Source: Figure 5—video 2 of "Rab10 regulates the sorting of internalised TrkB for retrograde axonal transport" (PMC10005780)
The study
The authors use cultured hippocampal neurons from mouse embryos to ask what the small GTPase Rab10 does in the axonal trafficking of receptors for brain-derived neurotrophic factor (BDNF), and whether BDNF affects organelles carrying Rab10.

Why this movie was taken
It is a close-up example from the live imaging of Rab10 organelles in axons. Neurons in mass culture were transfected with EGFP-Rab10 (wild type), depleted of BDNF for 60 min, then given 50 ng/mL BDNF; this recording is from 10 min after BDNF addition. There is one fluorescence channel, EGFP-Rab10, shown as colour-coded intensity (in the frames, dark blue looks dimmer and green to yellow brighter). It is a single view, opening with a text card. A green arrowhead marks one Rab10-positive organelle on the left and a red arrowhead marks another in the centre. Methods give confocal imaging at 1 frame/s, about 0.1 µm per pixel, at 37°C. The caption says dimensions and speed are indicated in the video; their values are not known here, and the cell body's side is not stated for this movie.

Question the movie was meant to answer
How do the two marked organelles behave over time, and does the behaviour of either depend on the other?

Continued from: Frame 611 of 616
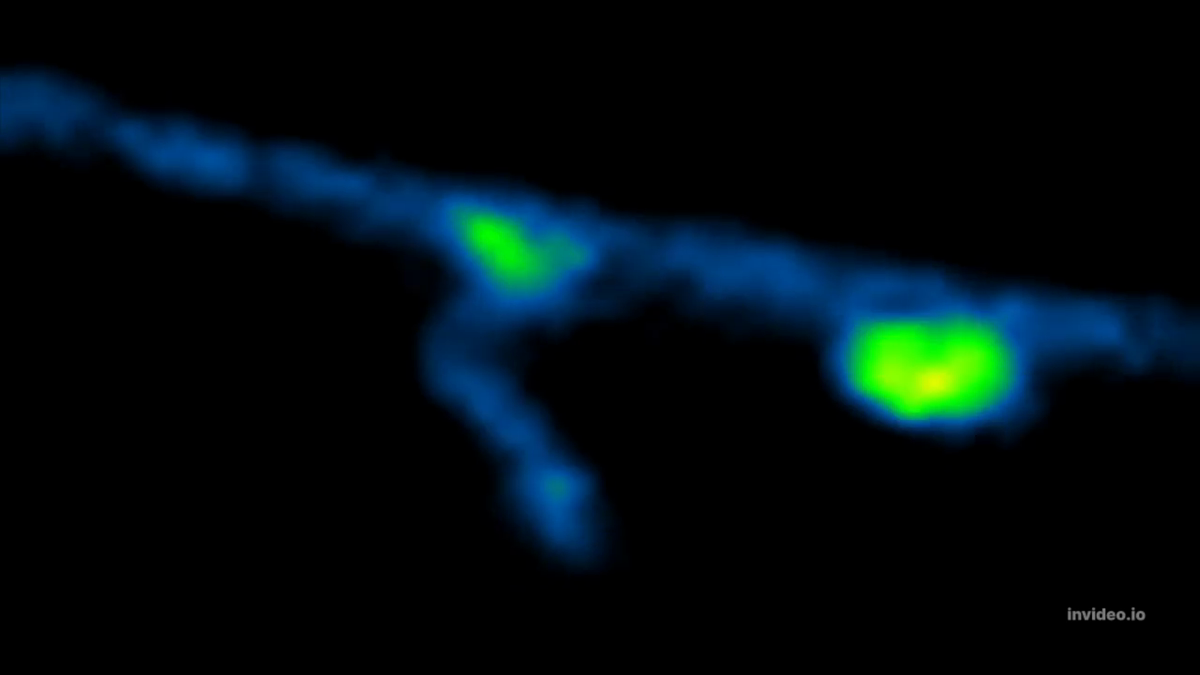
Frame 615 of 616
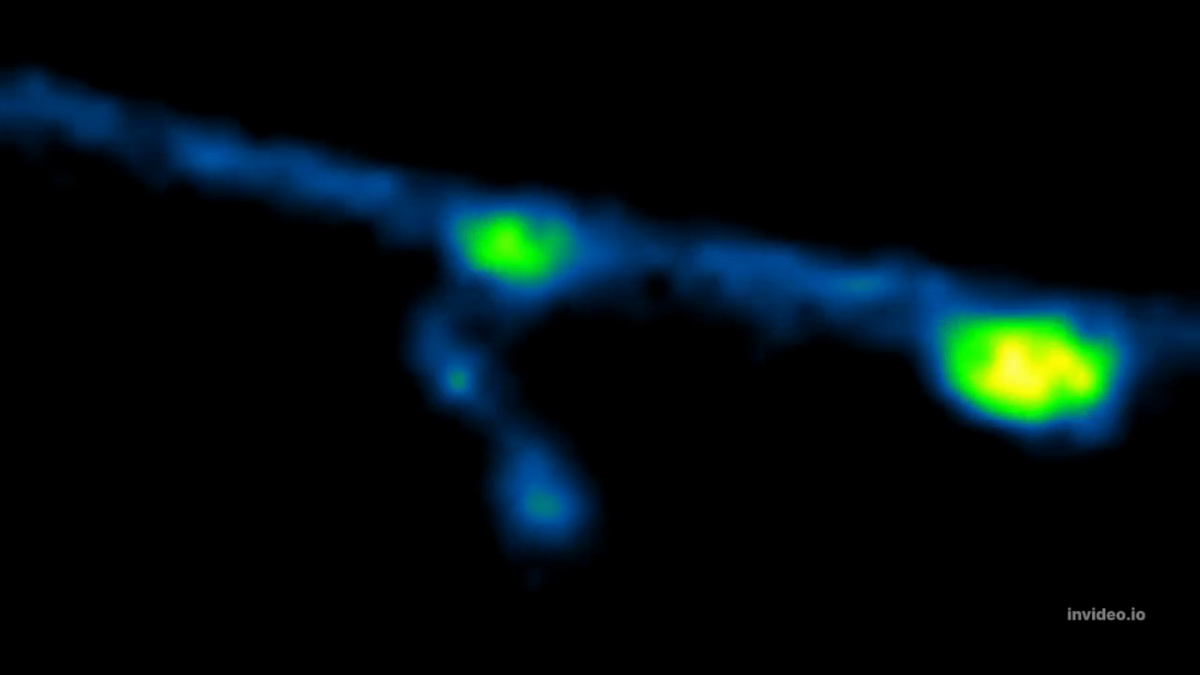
The axon carries the large Rab10 organelle farther from the branch, its centre gaining about 0.9 µm without a visible pause. At the stated playback that is roughly 0.2 µm/s, so the slowing in my last note was only a lull in stop-and-go transport. Several stronger Rab10 peaks appear inside it, fitting a multi-lobed organelle or a packed cluster turning through focus; extra Rab10 need not have been recruited.

The Rab10 cluster at the junction rounds into one compact body and does not follow. A weak spot appears in the stalk below it, perhaps a small carrier returning to the branch, though one sighting shows neither its origin nor its direction.

By the end, the mobile organelle has slowed at the branch, met the resident membrane and left faster. The marked "stationary" organelle lost its distinct position during contact, consistent with an influence. Earlier spontaneous withdrawals and the remaining cluster leave dependence, fusion and shared departure unproven; tracking the two with separable labels would be needed.

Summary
Axons carry membrane organelles by motors on microtubules, and EGFP-Rab10 marks those bearing Rab10. Times assume the stated 33x playback, about 1.1 s per video frame. A large Rab10 organelle, roughly 1.5 µm long, first withdraws from a short branch, about 1.1 µm between frames 345 and 377 (some 35 s, up to about 0.06 µm/s), while the shaft body at the junction holds its place. It then hovers at the field edge until about frame 487, as Rab10 shifts between that shaft body and another body inside the branch. From 491 it reverses and advances on the branch at about 0.05 µm/s, with a stall and a burst, and joins the shaft body at 533–535. It slows to about 0.02 µm/s by 563. The branch body gains signal after contact, then empties toward the shaft within a few seconds at 551–553, about 20 s after contact. A tail stretches behind the leading mass by 593–599; by 603 the organelle has broken free at about 0.35 µm/s. It then continues stop-and-go, having covered about 7.9 µm between 505 and 615 (about 2 min). A Rab10 cluster stays at the junction.

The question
The movie answers this partly. The left organelle is bidirectional: it retreats, hovers, runs at the branch, slows there and leaves faster (345–377, 491–535, 563, 599–615). The central organelle keeps its place in the branch but fluctuates, then loses its distinct body during contact (551–559). That timing is consistent with the mobile organelle influencing it, and the body does not re-form within the branch through 599, some 50 s later, whereas it returned after about 11 s when it vanished without contact (381–393). Joint departure is not supported: the departing organelle is no larger or brighter than on approach, and a cluster remains near the pre-contact position. That cluster shows only about half the pair's earlier signal, so some Rab10 is unaccounted for, though the display scale saturates and focus varies. The mobile organelle began its approach before any contact, so its start cannot depend on touching the central one; its slowing may equally reflect the branch point. This is one encounter, with one label and no untreated comparison, so BDNF's role is untested. In the companion movie of another axon, most bright Rab10 bodies also stay put before and after BDNF.

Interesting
1. The shaft bulges around the large organelle and narrows after it passes. Radial resistance could limit its speed: actomyosin controls axon diameter in hippocampal neurons [PMC7105375] and affects transport efficiency [PMC7563147]. Size alone is a poor explanation, because a body only slightly smaller in area later runs several times faster, and swollen lysosomes in other work kept their active transport speed [PMC3908945]. The travelling bulge is fairly certain, its mechanical role a guess. A membrane label with brief, mild myosin II inhibition should show whether a looser cortex changes speed on either side of the branch.

2. The shaft body loses about half its Rab10 signal while the branch body fills (429–457), before contact. This could be one flexible tubule or a local depot trading small carriers. The slow opposite trend is clear, but the image-to-image swings do not mirror each other and the displayed total is not conserved, so focus may explain many of them; confidence is moderate. Fast z-stacks, plus photoactivating Rab10 in one body, would show whether marked protein reaches the other. A luminal or transmembrane cargo label would separate membrane transfer from Rab10 cycling through the cytosol.

3. The departing mass draws out a tail, then the whole organelle leaps nearly 0.9 µm as the link is lost (599–601). A tether or shared membrane may have held it. The junction cluster is no evidence of a pull: the shaft body had already shifted about 0.3 µm in the direction of travel before contact, probably with the branch itself, and reached its final position only after the organelle left. The sequence is clear, the tether uncertain. Differently photoconverted organelles, imaged with microtubules and followed by electron microscopy, could test this.

